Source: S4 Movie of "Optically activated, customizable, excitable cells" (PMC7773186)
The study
The authors engineer HEK293 cells, using BacMam viruses, as a possible platform for screening fluorescent calcium and voltage sensors. The cells carry bPAC, a blue-light-activated enzyme that makes cAMP, and a cAMP-gated channel (CNG). The potassium channel Kir2.1, the bacterial sodium channel NavD and the gap-junction protein connexin-43 are added.

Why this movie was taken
It shows one well from a set of 10 wells given the full combination (Kuhl-CKNaCx cells), imaged to compare wells. The grey signal is taken to be R-GECO1, a red calcium sensor that brightens when calcium rises (the caption does not name it). Single panel, wide-field, 561 nm excitation. The text gives 20 ms blue-light pulses at 198 s and 400 s for this set. The printed clock (min:s) runs from 00:00 to 14:57 over 300 frames, about 3 s apart. Scale bar 15 µm.

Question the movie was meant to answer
Does calcium fluorescence change in individual cells over the 15 minutes, and if so in which cells, when and how often?

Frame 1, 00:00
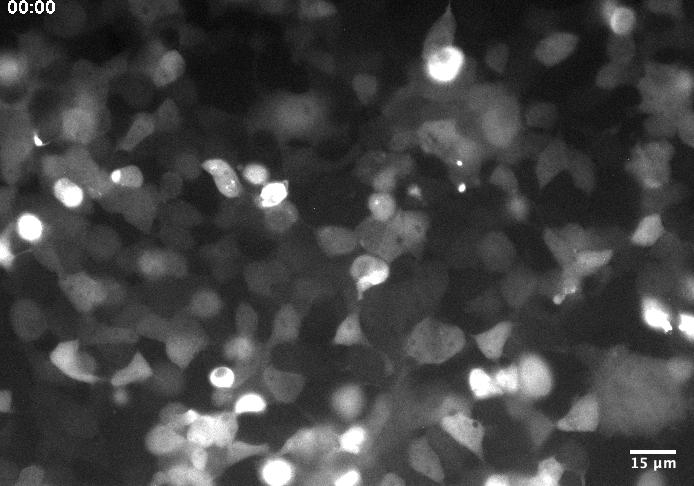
These HEK293 cells have been rebuilt into a light-triggered, electrically excitable sheet, and they are now at baseline, before any blue pulse. Blue light should activate bPAC to make cAMP, which opens the CNG channel and lets in calcium and sodium. Kir2.1 should hold the resting membrane negative, strengthening the drive for calcium entry and keeping NavD available to fire; NavD can then amplify a depolarization. Connexin-43 junctions should pass current, and possibly cAMP, between touching cells. The test is whether calcium changes in single cells, whether it follows the pulses or arises by itself, and whether neighbours share it.

The cells form a crowded, partly layered population, mostly spread, polygonal and dim, so most probably rest at low calcium. A minority, many rounded, are far brighter. They may express more sensor, be thicker, or be calcium-loaded and stressed; one frame of a single-wavelength sensor, presumably R-GECO1, cannot separate these. The brightest cells are saturated, so they could hide a further rise, and the dim cells are better reporters. Bright puncta in an elongated cell are probably sensor collected in lysosomes or aggregates, rather than local calcium release. Activity and coupling cannot be judged yet.

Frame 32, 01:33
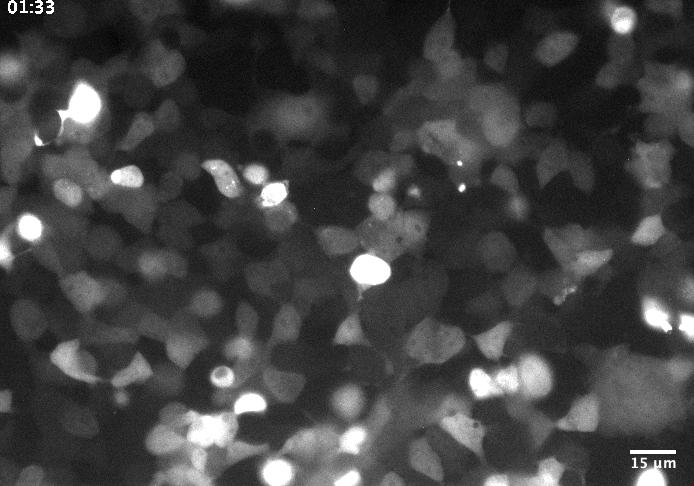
Individual cells are already raising and clearing calcium on their own, before any blue light, so the baseline is not quiet. The round cell beside the tapered cell at the top stays saturated until about 00:21, then fades smoothly to dim by about 01:10, as steady pumping would produce. Another cell at upper left rises from about 00:42, peaks at 01:03 and is mostly recovered by 01:21. As it falls, a nearby cell flares, lighting up its thin process, and stays saturated. The upper-right round cell climbs in the same minute, is saturated from about 01:06 to 01:27, and is fading by 01:33. The central cell brightens from about 01:03 and saturates by 01:15. Several bright cells were therefore calcium-loaded, not merely rich in sensor.

The onsets are scattered and most touching neighbours stay dim, so no shared wave is evident; the one close pair could be coincidence. Rises lasting tens of seconds probably reflect store release or prolonged entry, perhaps through CNG channels opened by basal cAMP; in other cells bPAC's low dark activity can raise resting cAMP (PMC8522238). A NavD spike could trigger entry, but calcium alone cannot show this.

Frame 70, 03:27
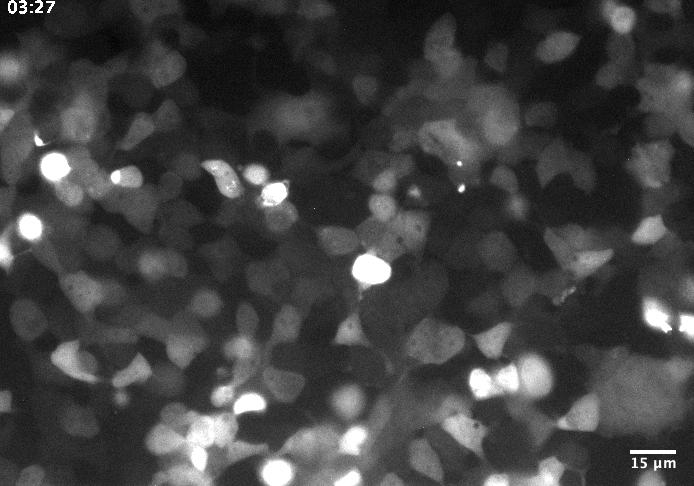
Individual cells keep firing separate, slow calcium transients, and the population shows no common rise by 03:27, nine seconds after the time the text gives for the first pulse (198 s). Nor does any frame around then show the brief whole-field brightening that blue light should leave on R-GECO1, which it photoactivates (PMC3586699), so on this clock the cells have probably not yet been stimulated.

The flaring upper-left cell and its process clear together between about 02:12 and 02:33, so that elevation lasted roughly a minute. The bright spot at the process tip persists and is probably separate material. An oval cell at upper right rises from about 01:45, peaks near 02:12 and recovers by 02:30; another at upper left stays raised until about 02:48, and a left-edge cell is saturated from about 02:39 to 03:15. The central cell stays saturated throughout, suggesting sustained entry or slow extrusion.

A rounded upper-left cell starts brightening by 03:09 and is saturated by 03:15, another rise that needs no pulse. Its neighbours stay dim, so connexin-43 is not visibly spreading calcium.

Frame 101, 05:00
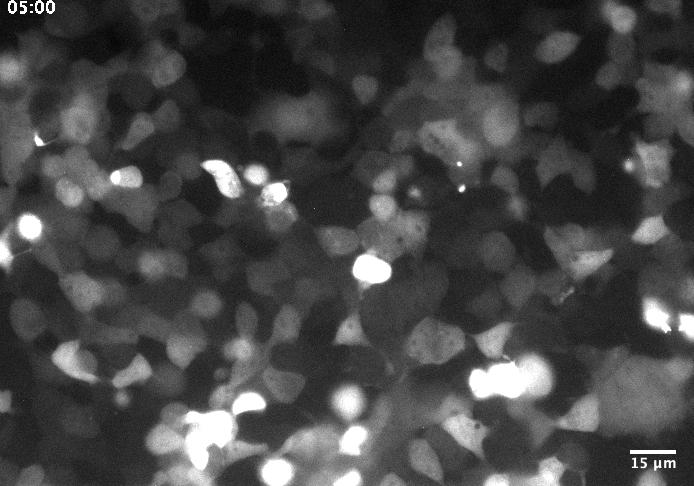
The blue pulse most probably arrives in this frame. Cells across the field brighten together by about 9%, each in proportion to its own signal, which is too uniform and abrupt for calcium; it fits blue light photoactivating R-GECO1 (PMC3586699). The printed 05:00 differs from the 198 s in the text, but frames taken 2 s apart rather than 3 s would reconcile them. The cells' calcium answer cannot yet be judged.

Everything before this frame is therefore baseline, and it is patchy: calcium rises in single cells and two tight clusters, while most of the sheet stays dim. The rounded upper-left cell clears between about 03:54 and 04:12. A round lower-central cell starts rising by 03:42, saturates by 03:45 to 03:57, then decays more slowly and is still raised at 05:00, as extrusion and store refilling would produce. Later onsets are staggered: the lower-left cluster by 04:12, the elongated upper cell by 04:30, and the lower-right group by about 04:54, just before the light. That spread probably reflects cell-to-cell differences in channel expression and excitability. The clusters could share calcium or depolarization through connexin-43, though glare from saturated, overlapping cells could mimic this. The central cell remains saturated.

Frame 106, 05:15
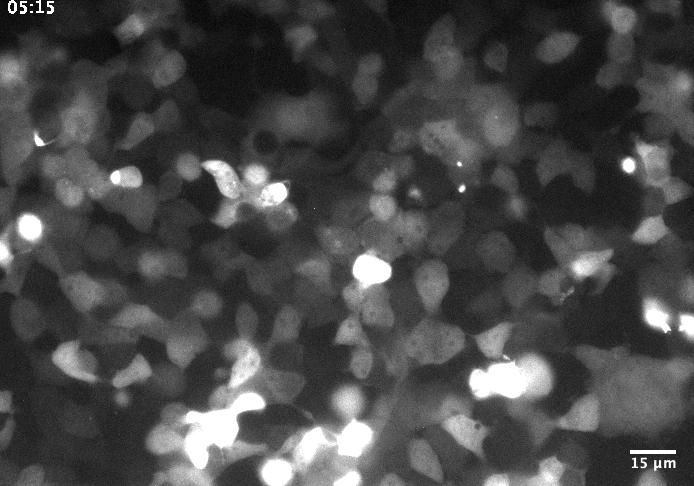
The sheet is now answering the light: many previously quiet cells raise calcium within seconds of the 05:00 flash, the first coordinated activity so far. The number of sites rising at once goes from no more than about six at baseline to about 35 by 05:15. By 05:06 a cell at upper left, the pair below the overloaded central cell and one in the right-hand group have risen. By 05:12 to 05:15 the pear-shaped cell beside the central group, a cell farther below it, the elongated lower-left cell and several bottom cells follow, the last near saturation. Not every cell joins, and the rises are graded.

A lag of about 3 to 15 s fits the designed path: bPAC makes cAMP, cAMP opens CNG channels, and calcium enters. In neurons a 50 ms blue flash is enough for PACmn, a membrane-anchored bPAC variant, to drive current through a CNG channel (PMC8522238). NavD firing or store release may add to it; calcium alone cannot separate these.

The onsets appear at several separate sites, so no single wavefront crosses the sheet. Some neighbours follow one another within 3 to 9 s, and in the right-hand group one cell dims as its neighbour peaks. That could be a messenger passing through connexin-43, or ATP, but cells that each respond to the same pulse with their own delay would look similar.

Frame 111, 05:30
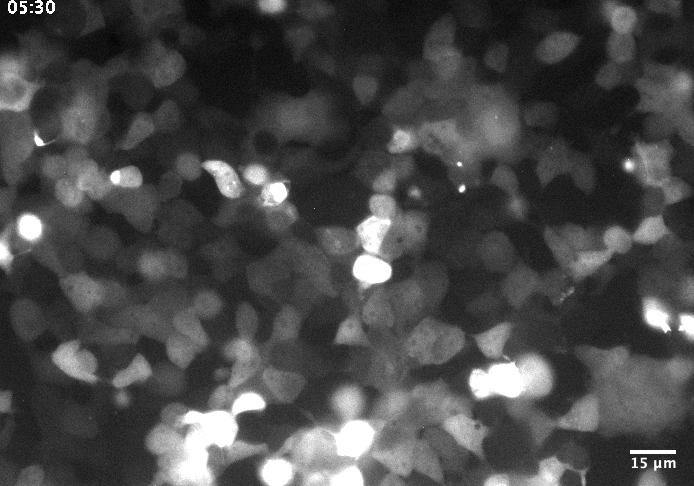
The light response is at its height, about 24 to 30 s after the flash: the first responders recover while other cells are still joining. The elongated lower-left cell and the cell beneath it peak near 05:18 as the broad cell beside them rises weakly; all are fading by 05:30. At the bottom, a cell touching the saturated group flares at 05:18, cells beyond it brighten from 05:21, and part of the original group dims. In the right-hand group a small round cell rises by 05:27 as its neighbour falls. The cell touching the overloaded central cell flares only at 05:27 to 05:30.

Such sequences look like a relay from cell to cell, but the timing supports this only weakly: nearby sites are at most slightly closer in onset than sites paired at random. Differences in bPAC, CNG or excitability could give each cell its own delay after the shared pulse, with some local triggering through connexin-43 or ATP on top. Simple electrical conduction is an unlikely pacemaker, because fibroblast sheets expressing a bacterial sodium channel, Kir2.1 and connexin-43 conduct at centimetres per second (PMC5071848).

Many transients last only about 10 to 15 s, shorter than the prolonged rises at baseline, so brief entry or release with rapid clearance is likely.

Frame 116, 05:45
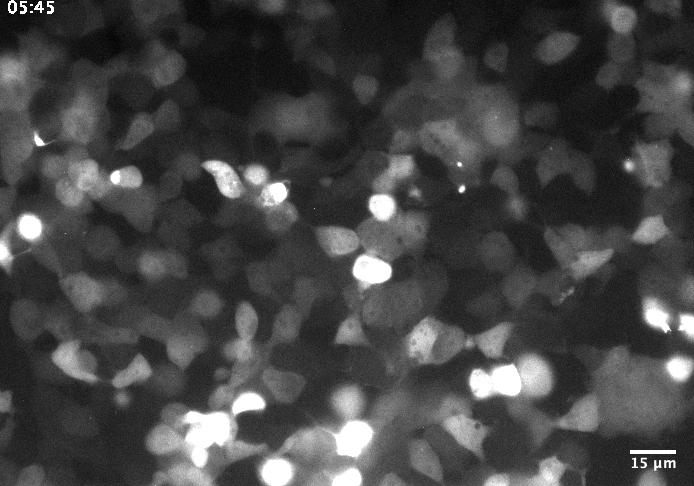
The light response is now declining, and late responders around the overloaded central cell fire in a visible sequence. The cell touching it falls steeply between 05:33 and 05:36, as the round cell above and the oval cell beside it rise. The round cell nears saturation by 05:39, and the next cell up brightens by 05:42. Activity here moves one cell roughly every 6 s, about 1 to 2 µm/s, so any relay must include a delay inside each cell before it fires. Connexin-43 or released ATP could pass the trigger; alternatively, these are simply cells with long delays after the 05:00 pulse that happen to be adjacent.

Below the central cell, one cell peaks near 05:33 to 05:36 and fades by 05:42, while another farther below rises by 05:36 to 05:39. A round cell at the right edge flares from 05:36 with no active neighbour in view, which fits a slow individual response to light better than a relay.

The overloaded cell hardly changes, and parts of the bottom clusters dim. Recruited cells can therefore still clear calcium, most of them within seconds of peaking.

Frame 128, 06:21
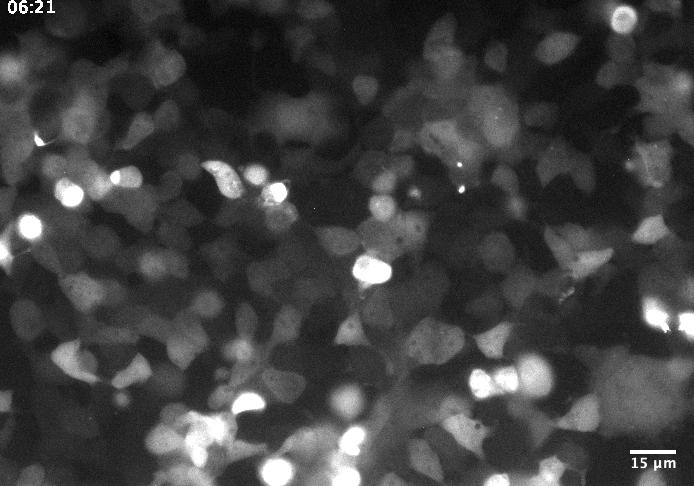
The response to light is over: about a quarter of the measurable cell area rose by more than 20% in the 45 s after the flash, and by about 06:03 most of it is back to baseline. Around the central cell, the oval neighbour and the round cell above fade by then, and no further strong responder appears beyond them. The right-edge cell drops from near saturation to dim between 05:45 and 05:51, while the lower clusters decline more slowly, so calcium load and extrusion capacity probably differ between cells.

Pumping by SERCA and PMCA would produce this recovery, once cAMP falls and CNG channels close. Refractory IP3 receptors, partly emptied stores or inactivated NavD could also end it; calcium alone cannot separate them.

New rises are few. A cell below the central one is still weakly raised around 06:03 to 06:09, the rounded cell at upper right climbs from about 06:03, and one at upper left goes from dim to near saturation between 06:09 and 06:21. The last two are far apart and most neighbours stay quiet, so the sheet is probably back to independent firing. The central cell is still largely saturated, though its saturated area has begun to shrink.

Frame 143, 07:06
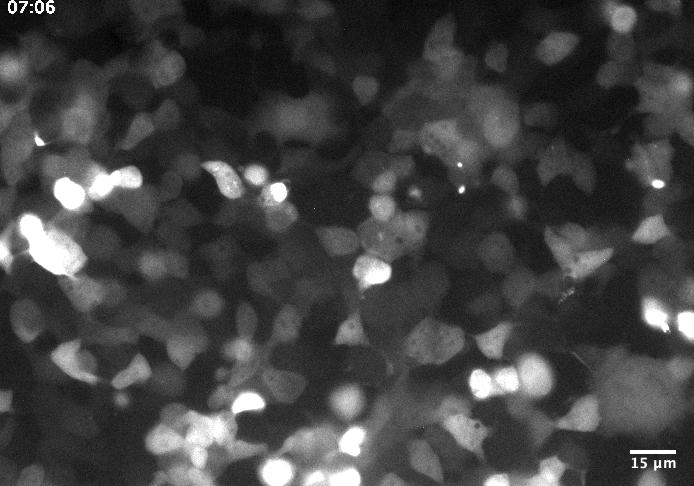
A local relay builds among the upper-left cells while the rest of the sheet stays mostly quiet. The time the text gives for the second pulse (06:40) passes with neither a whole-field flash nor a common rise, so on this clock light probably did not arrive then. A cell beside the saturated round one fills by 06:30. The thin cell bridging this pair to the next round cell lights up at 06:42 and fades by about 07:00, as another neighbour climbs from 06:51 to near saturation. A narrow cell below brightens at 07:00, and the broad, previously dim cell beside it goes from dim to near saturation between 07:03 and 07:06.

That abrupt jump suggests a threshold: probably regenerative store release or NavD-assisted calcium entry, triggered through connexin-43 or by ATP. The flash at 05:00 is two minutes past, so it is unlikely to be the immediate trigger, although lingering cAMP could have primed these cells. The right-hand group flares separately, from about 06:33 to 07:00.

The central cell is now dimming: its saturated area roughly halves between 06:36 and 07:12, so its extrusion still works, though slowly. The upper-right round cell clears too.

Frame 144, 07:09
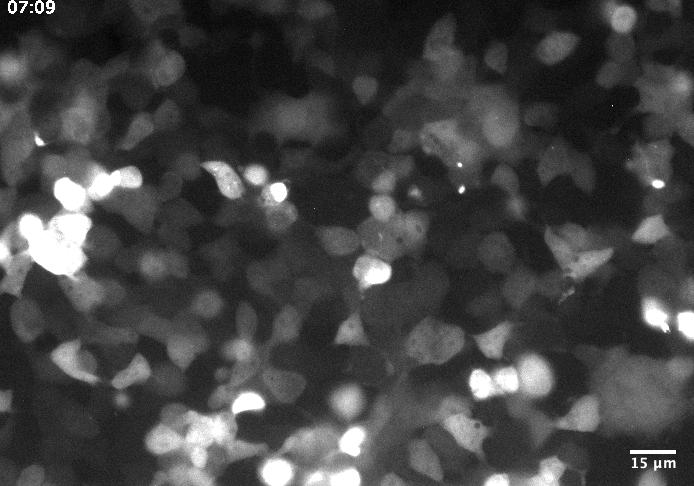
The upper-left relay keeps spreading and now fires on two sides of the broad cell that jumped at 07:06. Within one 3 s frame, the cell wedged between it and the saturated round cell above goes from dim to saturated, and a cell at the left edge brightens more modestly. The broad cell itself also fills further, so its calcium was still rising as its neighbours joined.

A dim-to-saturated jump in a new cell is too strong for passive leakage of calcium alone, and supports regenerative firing in each recruit: store release or NavD-assisted entry. The step is faster than the roughly 6 s per cell around the central cell, so the delay before firing probably varies between cells. The left-edge cell also lies next to another bright cell, so its trigger is ambiguous.

The cell touching the broad one below stays nearly unchanged, which suggests selective coupling or excitability. The rest of the sheet remains quiet, unlike its response to the 05:00 flash, so this is local recruitment without a fresh light trigger.

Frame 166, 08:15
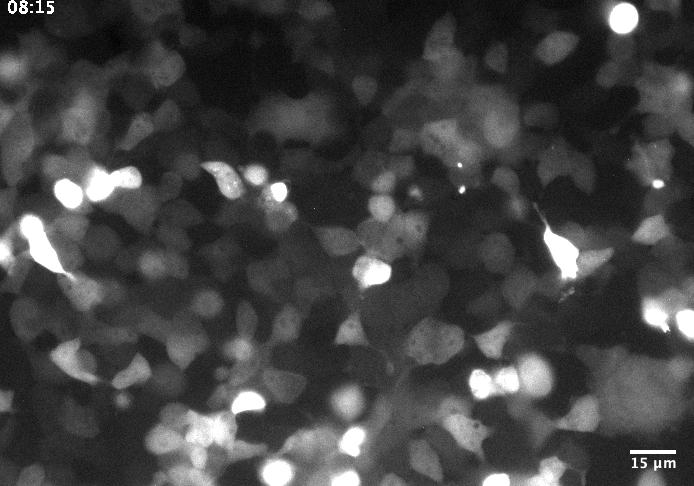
The last two upper-left recruits do not simply recover: the broad and wedged cells oscillate together while calcium drifts down. After their shared peak at 07:09 both fall to moderate by 07:18, rise again at about 07:24 to 07:27 and 07:42 to 07:45, and show only a weak rise around 08:06 to 08:12. The peaks are about 18 s apart, shrink each time, and coincide within a frame until the last. Repeated IP3-driven release with store refilling would fit, as would cyclic CNG or NavD-driven entry; falling peaks suggest partly emptied stores or stronger pumping by SERCA and PMCA. Their matched timing favours coupling through connexin-43, although ATP could act on both. The narrow cell beside them stays saturated, so any rhythm it carries is hidden.

Elsewhere, firing shifts to distant, separate cells. The upper-right round cell, which had cleared by 07:06, climbs again from about 07:54 to saturation, so single cells can fire repeatedly. In the right-hand group, one cell rises by 07:57 to 08:03 and saturates into its thin process by 08:15, while its touching neighbour stays nearly unchanged, so contact alone does not ensure spread.

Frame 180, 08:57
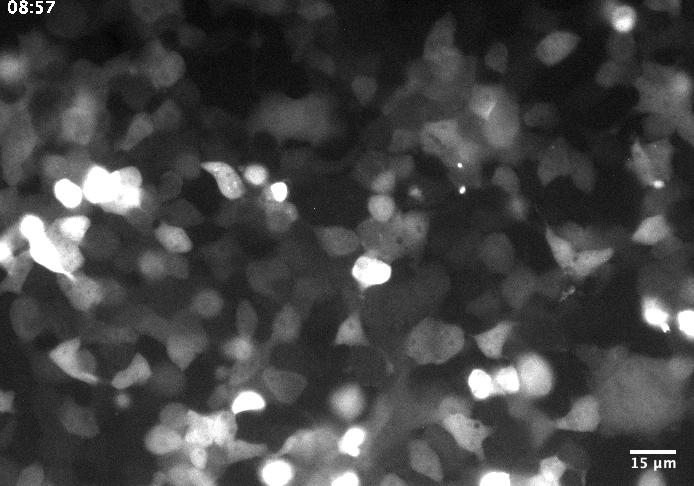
The two coupled upper-left cells strengthen their shared rhythm again: the broad and wedged cells rise together to about 08:33, subside by 08:45 and rise again by 08:57, both times far above the weak rise near 08:06 to 08:12. The interval is now about 24 s, longer than the 18 s of the earlier cycles. Such slowing and regrowth fits store refilling between rounds of IP3-driven release, or recovery of CNG/NavD-driven entry. Their timing still matches within about 3 s, which favours connexin-43 coupling, although ATP could act on both.

Nearby, a cell joined to the saturated round one peaks around 08:30 to 08:36 and falls, then the dim cell beneath jumps near saturation between 08:51 and 08:57, another threshold-like recruitment. A cell farther right instead climbs gradually from about 08:36.

The central cell refills between about 08:24 and 08:42 without recruiting neighbours. The right-hand cell with the process clears mostly after 08:48, its touching neighbour never clearly responding. No flash has come since 05:00, so activity is largely self-sustained, perhaps with raised basal cAMP.

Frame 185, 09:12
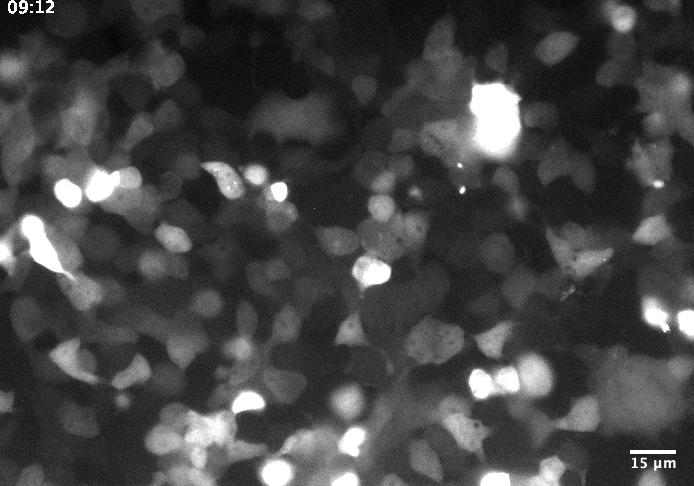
The calcium relay now reaches a pair of touching, previously moderate cells left of the upper-right round cell, and each partner fires differently. The upper cell ramps over about 12 s, from moderate at 08:57 to saturation by 09:06 to 09:09. Its lower neighbour stays essentially unchanged until 09:09, then saturates throughout within one 3 s frame. Slow leakage through junctions should have raised it progressively, so this supports a threshold inside the recruit: regenerative store release or NavD-assisted entry. The trigger could be depolarization or IP3 through connexin-43, or ATP, although coincidence cannot be excluded. Other cells around the pair stay dim, apart from likely glare, so recruitment remains selective.

At upper left, the two oscillating cells dim by about 09:06, completing their latest shared rise and fall. The cell beneath the saturated round one clears by 09:12, a brief transient of about 15 s. The only flash so far came more than four minutes ago, so light cannot be the immediate trigger.

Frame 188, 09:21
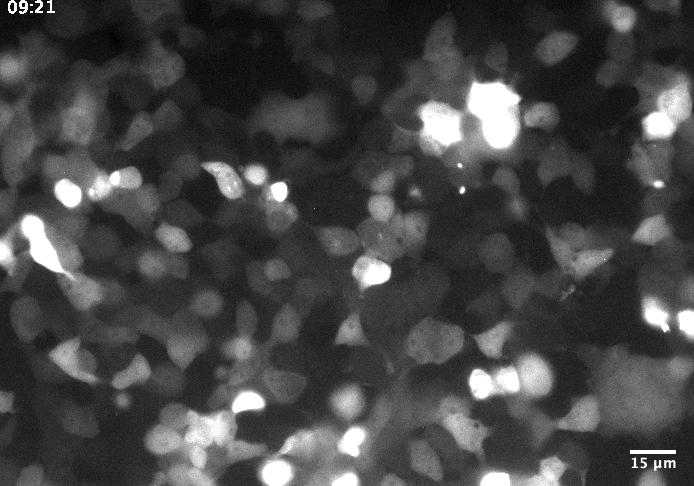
The firing pair near the upper right now recruits cells on both flanks, so the neighbours I called unresponsive at 09:12 were only delayed. The small cell on its right brightens at 09:15, strongest on the side facing the pair. It is nearly even by 09:18, then partly fades. This gradient is the best evidence yet for a trigger arriving at the contact: calcium or IP3 through connexin-43, then a release wave across the cell. Glare from the pair may exaggerate it, and locally released ATP could also act there.

The left flank cell rises clearly by 09:18 and saturates by 09:21, while a small area between it and the pair stays dim. The signal may therefore bypass a weak responder, or travel through contacts out of focus.

A round cell near the right edge rises at 09:15, too distant and too early for a simple cell-by-cell relay from the pair, so probably independently. Its upper neighbour follows at 09:21. At upper left, the cell beside the saturated round one clears by 09:18.

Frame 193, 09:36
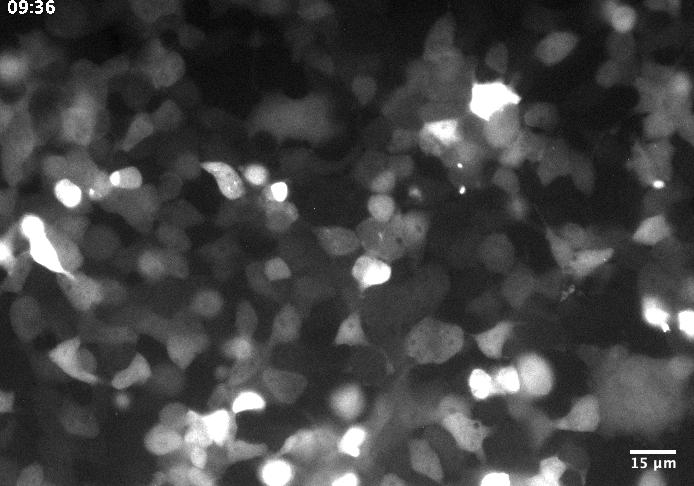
The relay near the upper right is burning out: its recruits clear calcium in sequence while only one weak new responder appears. The pair's lower cell drops from saturation to moderate between 09:24 and 09:30, yet its touching partner stays saturated throughout. Connexin-43 therefore does not equalize their calcium, so each cell's own pumping and entry probably set how long it stays loaded. The left flank, which I treated as one cell, looks like two overlapping cells: the upper clears by about 09:27, the lower starts fading only by 09:36.

Just below the pair, a thin strip brightens at 09:30, first at its far end and then, by 09:33 to 09:36, nearer the pair. That direction argues against simple leakage from the pair; it may be an internal wave, or two small cells firing in turn.

At the right edge, the round cell and its follower clear by about 09:30, brief transients. Modest new rises elsewhere, left of centre by 09:27 and in the lower-left cluster by 09:36, look independent.

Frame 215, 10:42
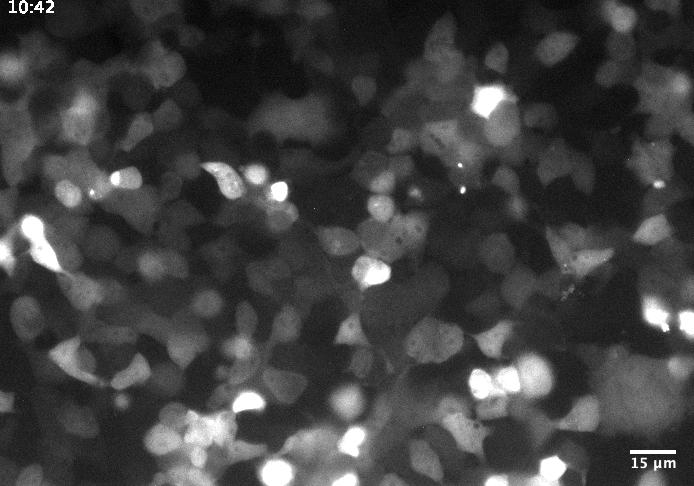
A second whole-field flash arrives at 10:00, and this time the sheet barely answers. Cells again brighten together by about 9% for one frame, in proportion to their signal, as a blue pulse photoactivating R-GECO1 would do. In the next 45 s only about 3% of the measurable cell area rises by more than 20%, against about a quarter after the first flash, and no more than in windows without light. A few cells do fire soon after: a small cell above the upper-right pair and one near upper centre within about 10 s, then one at the top at 10:18 and, by 10:21, one at upper left and one just below the central cell. Several of these also fired after 05:00, so weak individual responses are possible.

The loss could reflect lasting cAMP and faster cAMP breakdown, channels held shut by earlier calcium load, or partly emptied stores; the movie does not separate these.

Long-loaded cells meanwhile recover. The left flank of the upper-right pair falls to moderate by 09:48 to 09:57, and the lower-left cluster loses its saturated core. The saturated round upper-left cell clears after about 10:00, and the narrow cell near it starts to dim by 10:42. The pair's upper cell also shows less saturated area, so its extrusion, probably through PMCA and SERCA, is finally overtaking entry or release.

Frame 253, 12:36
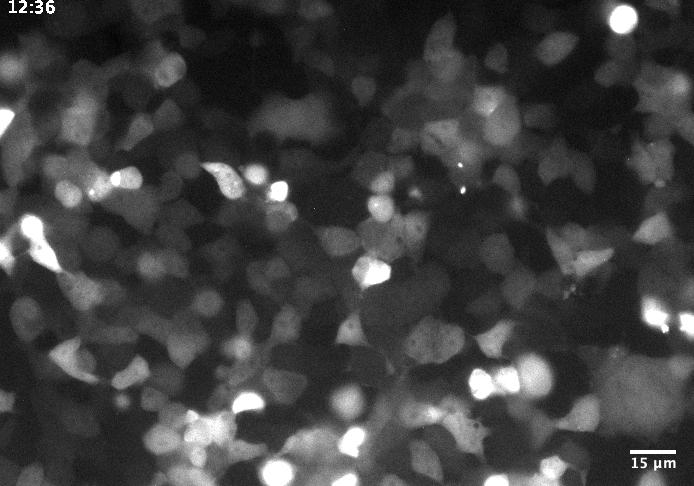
Local recruitment returns more than a minute after the second flash, so the cells can still spread activity although they did not answer that light as a sheet. In the lower-left area, an angular cell saturates by 11:15 to 11:21 while two elongated cells above it, a cell nested beside its neighbour and a small cell below all brighten. The elongated cells recover by 11:39, whereas the angular cell takes until about 11:57. A shared trigger through connexin-43 or ATP fits this clustering, with load and clearance set by each cell.

At upper left, the punctate cell saturates by 11:21. Its left neighbour peaks around 11:39 and its right one around 11:57, each then recovering within about 20 s, while the punctate cell stays loaded past 12:18. Such staggered peaks suggest recruitment with variable delays, although independent firing remains possible.

The upper-right pair's upper cell gradually clears, and several right-hand flashes are gone within about 20 s. The upper-right round cell climbs to saturation for the third time, by about 12:30, after bouts near 01:15 and 08:15. It looks rounder as it fills, as it did in both earlier bouts, so this is probably its own glare and not mitotic rounding.

